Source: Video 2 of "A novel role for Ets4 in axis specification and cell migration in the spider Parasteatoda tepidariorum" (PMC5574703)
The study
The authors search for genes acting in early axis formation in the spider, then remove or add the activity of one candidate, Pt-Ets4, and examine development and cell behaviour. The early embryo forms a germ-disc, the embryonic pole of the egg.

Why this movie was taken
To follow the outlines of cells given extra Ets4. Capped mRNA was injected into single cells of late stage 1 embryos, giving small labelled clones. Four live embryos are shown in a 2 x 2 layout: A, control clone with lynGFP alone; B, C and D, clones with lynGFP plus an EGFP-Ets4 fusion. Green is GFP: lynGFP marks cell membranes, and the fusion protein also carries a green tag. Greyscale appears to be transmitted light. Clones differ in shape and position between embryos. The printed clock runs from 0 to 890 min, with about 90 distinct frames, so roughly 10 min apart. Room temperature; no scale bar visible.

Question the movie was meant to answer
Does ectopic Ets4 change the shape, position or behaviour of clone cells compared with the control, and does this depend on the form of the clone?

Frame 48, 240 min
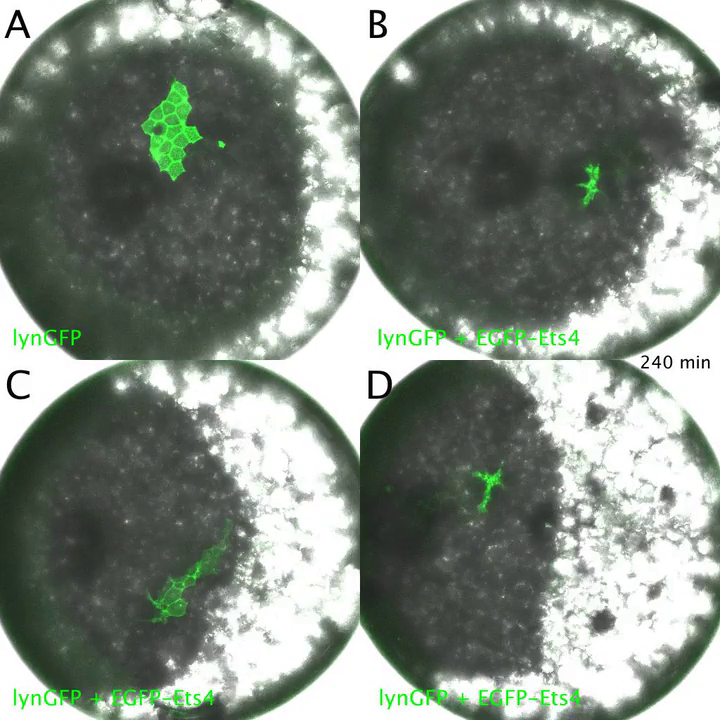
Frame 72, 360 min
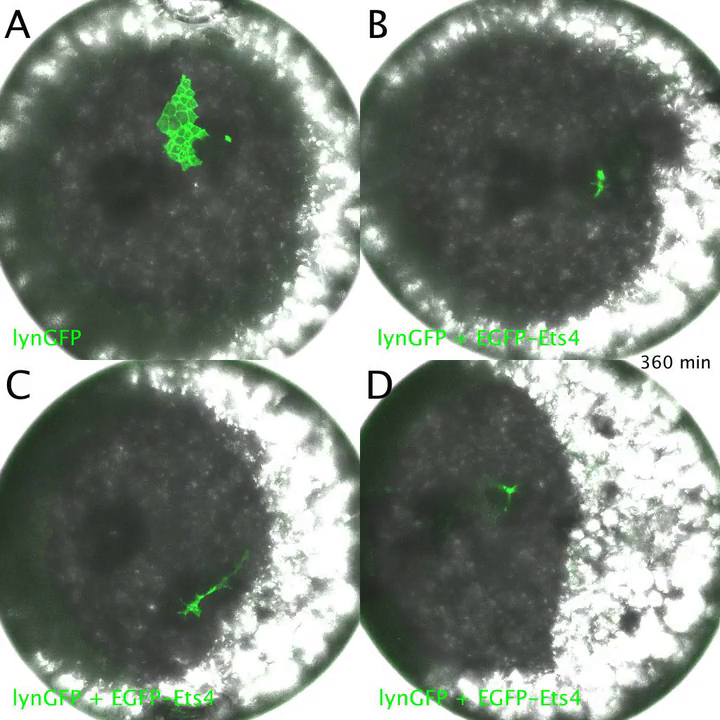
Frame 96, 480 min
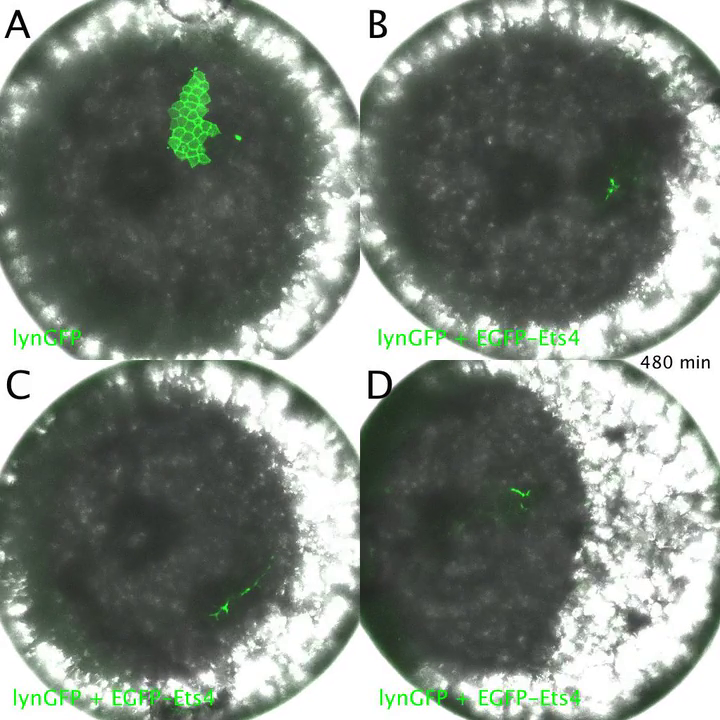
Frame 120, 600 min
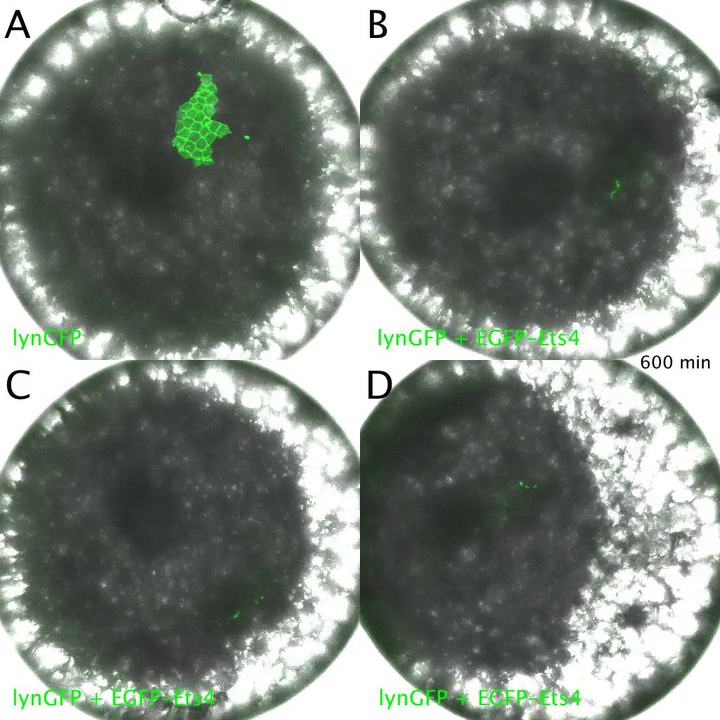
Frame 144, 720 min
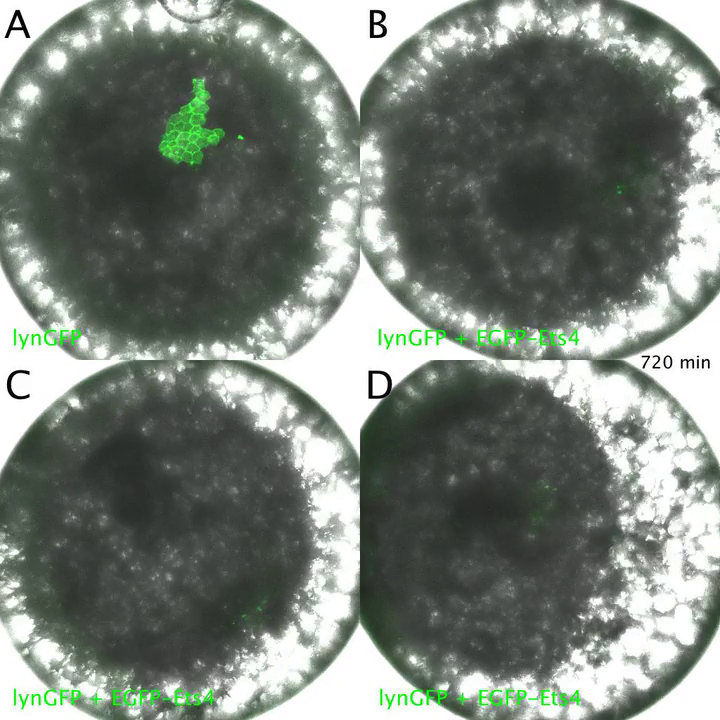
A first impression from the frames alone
Shade around Ets4 clones may be an ectopic cumulus-like cell pile. Seen: in C a dark patch surrounds the shrinking band and its later dots, with blurred label inside it; B has a similar shade. Inference: internalised Ets4 cells, perhaps with recruited neighbours, stack like the central thickening. The patch in C looks larger than the remaining labelled spots, so unlabelled cells may contribute. Other rim areas also look dark, so confidence is low.

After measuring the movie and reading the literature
Dark patches are probably the sunken Ets4 cells
Spider embryo cells given extra Ets4 sink under the surface sheet, and a dark patch clear of other dark bodies in one of three filmed clones is most simply a heap of those same cells, a sinking that the source paper already reports while saying it does not make a fully functional cumulus.

No movie here gives depth, so it cannot be shown directly that the shade is a heap of cells, nor that every cell in it is labelled. What can be tested is where and when the shade appears, and how large it is.

A shade darker than matched disc lies beside two of three Ets4 clones and not beside the one control clone. In B the band around the label goes from slightly light (82.5 against 76.6, frame 24) to dark (48.9 against 65.7, frame 96). In C it is not yet distinct at frame 48, but reads 52.0 against 61.9 at frame 96, with no matched position darker. D is weak. Only C is clean, because B's shade joins a dark body present from the first frame.

Some measurements count against reading darkness alone as special. Unlabelled spots near the rim of the control reach 0.58 to 0.81 of the central thickening's contrast, close to C's 0.79 to 0.92. What sets C apart is position: at frames 96 to 120 its darkest off-centre spot is at the clone.

The simplest cause is the clone itself, sunk and stacked. The shade grows as the labelled surface shrinks, blurred label lies within it, and C's patch is about as large as the clone was before constriction. Much of the dark area shows no label, but the paper says the cells above are opaque.

Video 3 repeats this in one Ets4 embryo, with none at its control. A bright mass like the central thickening forms at the clone, in a channel where the control label adds no brightness. At half maximum it matches the label in area, with 85 to 97% inside. At a low threshold about a fifth lies outside, so a few recruited neighbours remain possible. Counting nuclei did not settle this.

An ectopic cumulus is the part that fails. The source paper shows labelled cells below the epithelium, finds hunchback and twist on but no decapentaplegic, reports later dispersal, and states that Ets4 is not sufficient for a fully functional ectopic cumulus. Cumulus grafts in a tarantula induce BMP signalling and a second dorsal field, which is the test a real second cumulus would have to pass. Normal internalisation at the rim may add late shade (inferred).

Verdict: the shade is real, cleanly in one of three clones. Delaminated clone cells are the likely cause, and that behaviour is already published. Cumulus identity is contradicted by the paper, and recruitment is untested.

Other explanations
1. Unlabelled neighbours recruited into the heap. For: glow covers only 13-39% of C's dark pixels at frames 60-140, and 19-23% of the faint mass lies outside the label in Video 3B. Against: label under opaque cells is hidden, C's patch is about clone-sized, half-maximum footprints agree. About 10% as a main contributor; a minor contribution is not excluded.
2. Normal internalisation at the rim. For: it occurs in this species, and unlabelled rim spots in control A reach 0.81. Against: C's darkest off-centre spot sits on the clone at frames 96-120, and the shade starts when the clone shrinks. About 8% as main cause; likely adds late shade in C.
3. Pre-existing dark body. True for part of B: it is there from frame 1, and at frames 108-120 the darkest place in B's disc is about 40 px from the label. Not seen at C. About 3% for the whole.
4. Vignette, focus or overlay artefact. For: the shaded left edge gives spots up to 1.01 (C, frame 72). Against: C's clone is on the bright side, and the red channel was used. About 2%.
5. A functional second cumulus. Against: dpp absent, cells disperse, authors say not. About 2%.

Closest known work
Nearest: PMC5574703 (source, opened). Same clones, delamination, position under the epithelium, hb and twi on, dpp off, not a full cumulus. Left as new: only that the sunken heap is visible without label and, in one Video 3 embryo, matches the label at half maximum.
PMC9535882 (opened): Ets4 (g4238) knockdown gives cumulus dispersal; central and rim internalisation in the same species; a cumulus-like thickening in g7720 knockdown that develops no further. No ectopic Ets4 in the passages read.
PMC4618530 (opened): internalisation at centre and rim in spiders, cumulus first. No Ets4 in the passages read.
PMC7128004 (opened): a grafted cumulus induces pMad signal and a second dorsal field in a tarantula, which a functional second cumulus should do.
PMC4982120 (not opened, seen in search only): germ-disc condensation.

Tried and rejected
First label mask was empty through a coding error. Late label tracking in a check caught captions (B 130-147, C 140-147) and was replaced by a check. Boxed dark areas in a check (4,000-10,000 px) include rim and, in D, the central thickening, so they are not patch sizes; but they do not favour a small patch. Footprints in Video 3B at frames 5-15 were unstable, before the heap formed. In a check the central-thickening finder picked B's clone or rim body at frames 96-120, so B's relative contrasts there are not used. Nuclear counts in Video 3B changed with threshold and were dropped. Four searches found no other paper on ectopic Ets4 in spiders.

